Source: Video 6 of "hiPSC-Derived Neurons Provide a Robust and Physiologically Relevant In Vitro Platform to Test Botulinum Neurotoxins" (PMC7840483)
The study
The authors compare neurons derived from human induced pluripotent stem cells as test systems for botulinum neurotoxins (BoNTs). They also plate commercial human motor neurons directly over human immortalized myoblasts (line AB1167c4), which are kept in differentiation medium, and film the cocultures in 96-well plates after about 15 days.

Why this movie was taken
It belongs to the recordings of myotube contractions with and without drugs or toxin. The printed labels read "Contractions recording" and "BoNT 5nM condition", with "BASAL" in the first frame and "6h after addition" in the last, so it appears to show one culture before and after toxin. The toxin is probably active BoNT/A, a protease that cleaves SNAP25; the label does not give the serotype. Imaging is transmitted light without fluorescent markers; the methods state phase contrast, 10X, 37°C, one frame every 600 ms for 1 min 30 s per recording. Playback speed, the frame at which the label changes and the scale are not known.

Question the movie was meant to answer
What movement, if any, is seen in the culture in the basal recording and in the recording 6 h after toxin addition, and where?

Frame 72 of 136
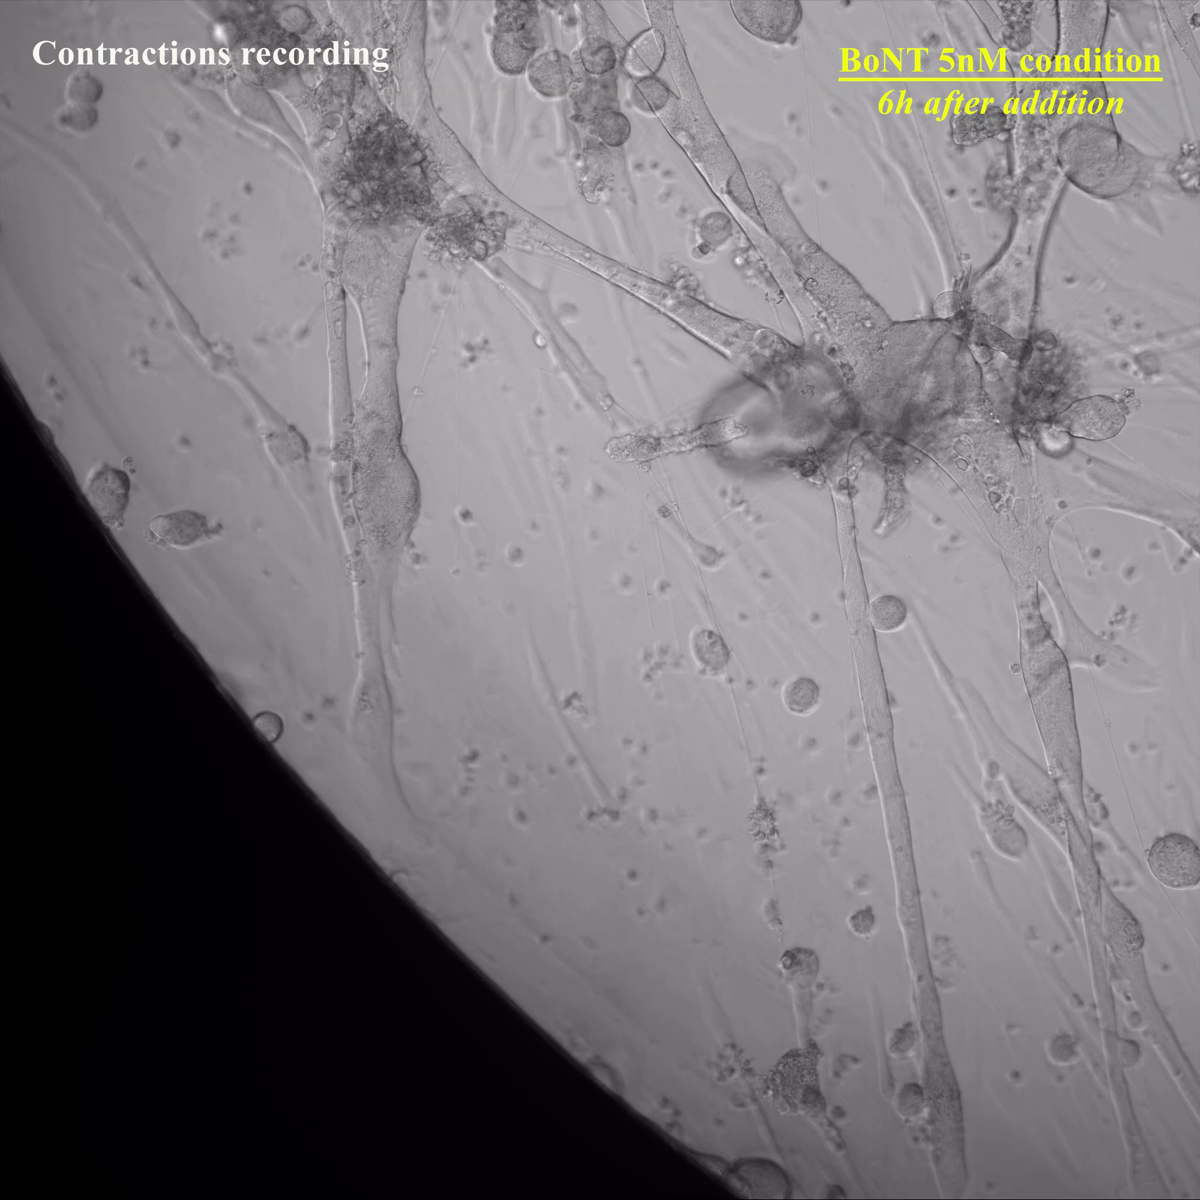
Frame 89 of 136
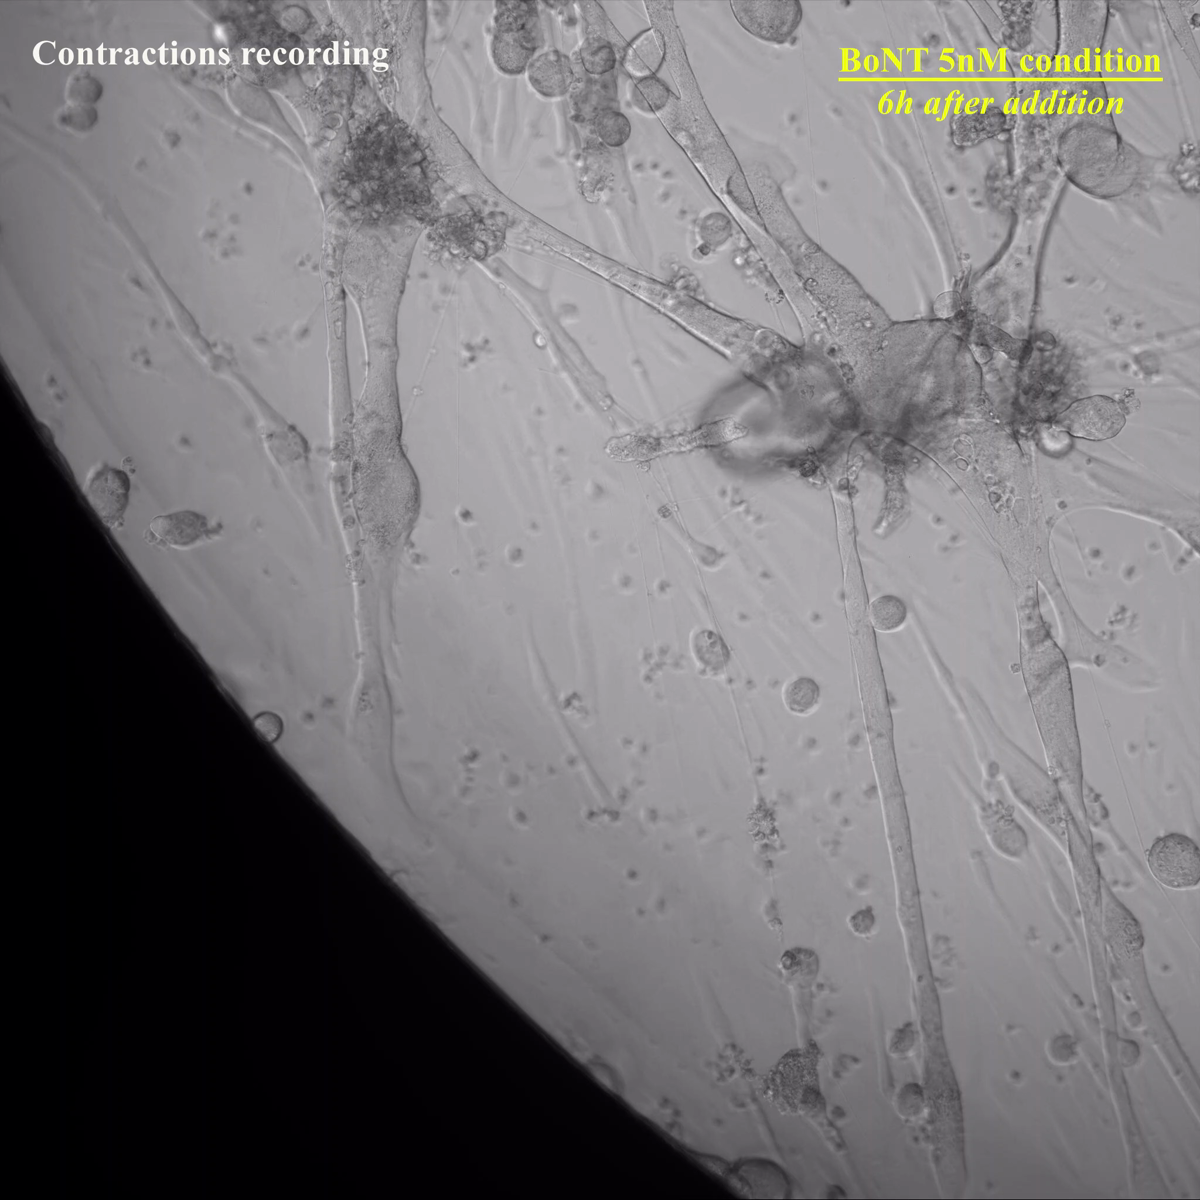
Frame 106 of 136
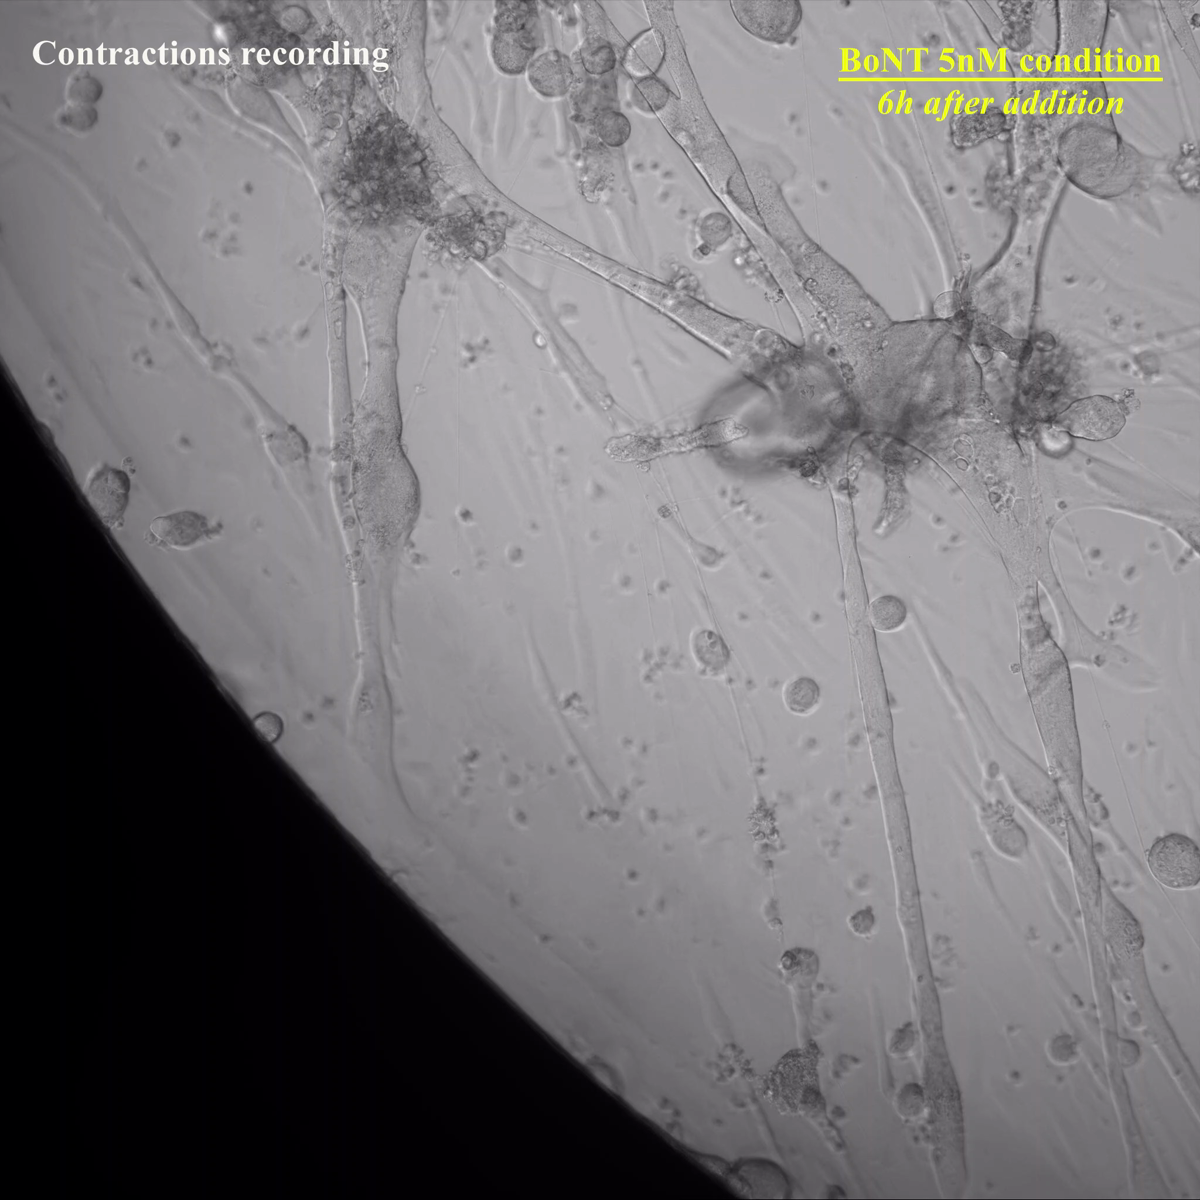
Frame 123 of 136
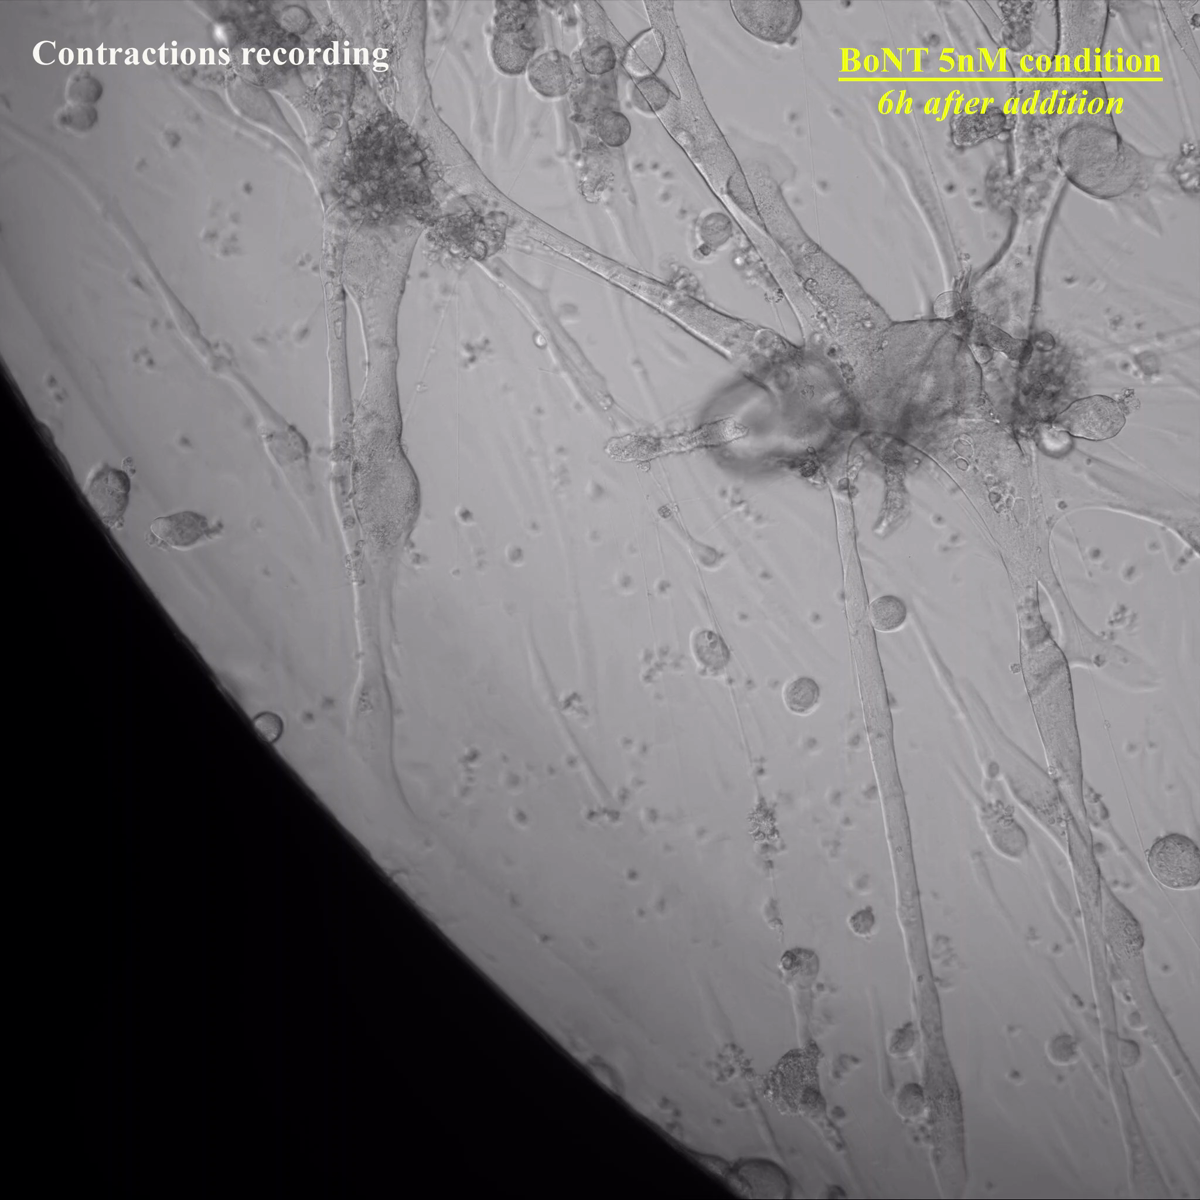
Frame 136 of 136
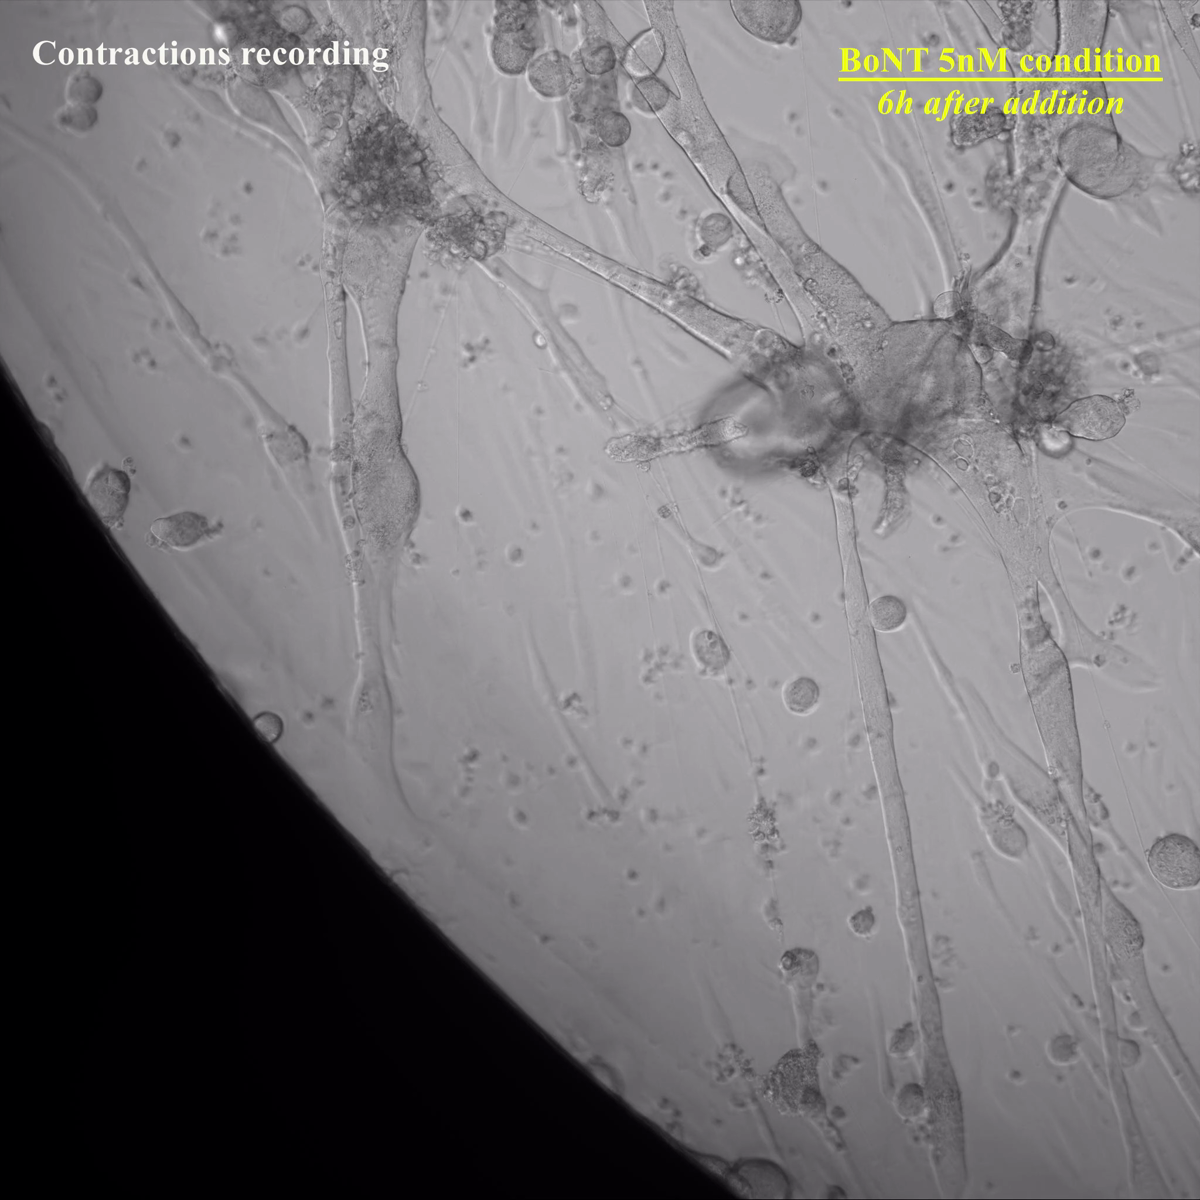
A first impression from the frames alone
A bundle still in the basal recording twitches 6 h after toxin. Seen in frames (frame-by-frame notes): the bundle slides along its length, away from the clump, and returns, clearly at frames 77, 88, 95, 109, 111, 121 and 125. No displacement was detected there in frames 1-71. Known: BoNT/A cleaves SNAP25 in terminals, so it should remove nerve-driven contractions and not create them. Inference: the bundle may receive axons that are not yet intoxicated and became active, its motor neuron may have lost an inhibitory or competing input that toxin silenced first, remodelling may have freed a bundle that was previously held too tightly to move, or the muscle may fire by itself. A field-wide count of twitches would hide this change of location.

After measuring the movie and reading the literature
Quiet muscle fibre twitches six hours after toxin
In one field of one human nerve-muscle culture, a muscle bundle that did not move in 71 frames before botulinum toxin twitched nine times in 65 frames recorded 6 hours later, when the originally active clump had almost stopped; one treated field cannot show that the toxin caused this.

The culture holds human muscle fibres driven by human motor neurons. Before toxin, the central clump and the fibres above it twitch strongly (up to 1.9 px) in frames 1-37 and then stop, still within the basal recording. The long bundle on the lower right never exceeds 0.12 px in any of 12 patches. Six hours after 5 nM BoNT the clump moves only slightly, in step with a small clump at upper left, and the lower right bundle twitches nine times in 65 frames. All 7 frames named by the first reader are real events.

The movement is local and fibre-shaped, and follows neither field drift nor the upper-left site. Two corrections are needed. The lower fibre's ends converge while the spindle above moves less, so the spindle is probably pulled by the fibre beneath it. And the upper-left site was active before toxin as well, so only one of the two sites active at 6 h is new. The bundle is recognisable in both recordings, but its upper part has shifted and folded.

What caused the switch is untested. No blocker was added at 6 h, no stain marks intoxicated terminals, and there is one BoNT field.

Contraction at 6 h is expected: the paper reports about 31 % left with 5 nM, and none at 24 h. The monoculture and the tubocurarine-treated culture show no fibre-shaped movement, so surviving nerve input is the simplest source. The pooled counts in Fig. 7D do not show where it occurs.

The single untreated control cuts both ways. Over 6 h without toxin one fibre falls silent and the main junction reverses its pull; that fibre also paused for about 49 frames within a clip. So short clips can miss a fibre that works in bursts. But no control fibre starts independently, no pause seen elsewhere is as long as 71 frames, and nine events against zero does not fit a steady rate. Some change of state is likely.

A toxin-specific route is known: BoNT/A silences inhibitory synapses first and briefly disinhibits mouse networks, within tens of minutes at 20 pM and without muscle (PMC4407583). It fits 6 h at 5 nM poorly.

The observation is confirmed in one bundle; residual, intermittent nerve drive is most likely (about 65 %). The uncropped basal recording and control and BoNT/A(0) wells mapped fibre by fibre would show how often silent fibres start without active toxin; tubocurarine at 6 h would test nerve drive.

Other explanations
1. Toxin-induced release (inhibitory or competing input lost first): about 10%. For: BoNT/A silences GABA before glutamate synapses and disinhibits networks (PMC4407583); the start is seen in the BoNT field and not in the one control. Against: there the half-times were under 10 min and about 70 min at 20 pM, whereas this is 6 h at 5 nM; the output synapse should be failing too; inhibitory input to this bundle is unknown.

2. Mechanical release (active in basal but held isometrically, then freed by remodelling): about 15%. For: the spindle is displaced and folded at 6 h. Against: basal movement is 0.12 px at most along the path, and the lower fibre changed shape less than the spindle. No force or calcium signal tests it.

3. Muscle firing on its own: about 6%. Against: no fibre-shaped movement in 1 monoculture or 1 tubocurarine 6 h clip; contractions reach zero at 24 h with 5 nM. Neither control contains BoNT-treated muscle.

4. Artefact (drift, focus, splice, passive pull by the clump): under 4%. Against: local fibre-shaped motion, no matching global shift, out of step with the other site. A pull from a fibre just outside the right edge of the field cannot be fully excluded.

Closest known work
Nearest: PMC7840483 (source, opened in passages): same culture and residual contractions at 6 h, but only pooled counts. Left as new: the location, in one field: one bundle starts while the main site nearly stops.
PMC4407583 (opened in passages): BoNT/A blocks GABA before glutamate synapses and briefly disinhibits networks; same idea of activity rising before silence; differs in mouse neurons, no muscle, minutes, 20 pM.
PMC8647380 (opened in passages): similar human coculture, spontaneously active motor neurons, contractions at 16 and 24 h after BoNT/A; no per-fibre location in the passages read.
PMC11815696 (opened in passages): spontaneous activity in only a subset of innervated engineered tissues; dose- and time-dependent block; whole-tissue force.
PMC7599749 (opened in passages): human myotube/rat cord coculture; cholinergic blockers stop contractions, and irregular spasms precede synchrony on recovery; no BoNT.
PMC3944787 and PMC4273590 (search openings only, not opened): BoNT/A lowers network activity on electrode arrays; denervated muscle fibrillates.

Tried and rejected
Variance map: too weak to separate the bundle from drifting debris. Kymographs: twitches barely visible, so optical flow was used. The first run on other movies gave no output and was redone. One script failed on a syntax error. Whole-field motion in the tubocurarine 6 h map is a vertical shift (sd 0.078 px); after removing it 0.38 % of the area exceeds 0.3 px, as against 13 % at its basal. The control branch moving at 6 h was rejected as a newly active fibre because it moves in step with the main junction; by eye on traces, not by a fitted model. The idea that all activity moved to a new place was rejected: the upper-left site is active in both recordings.

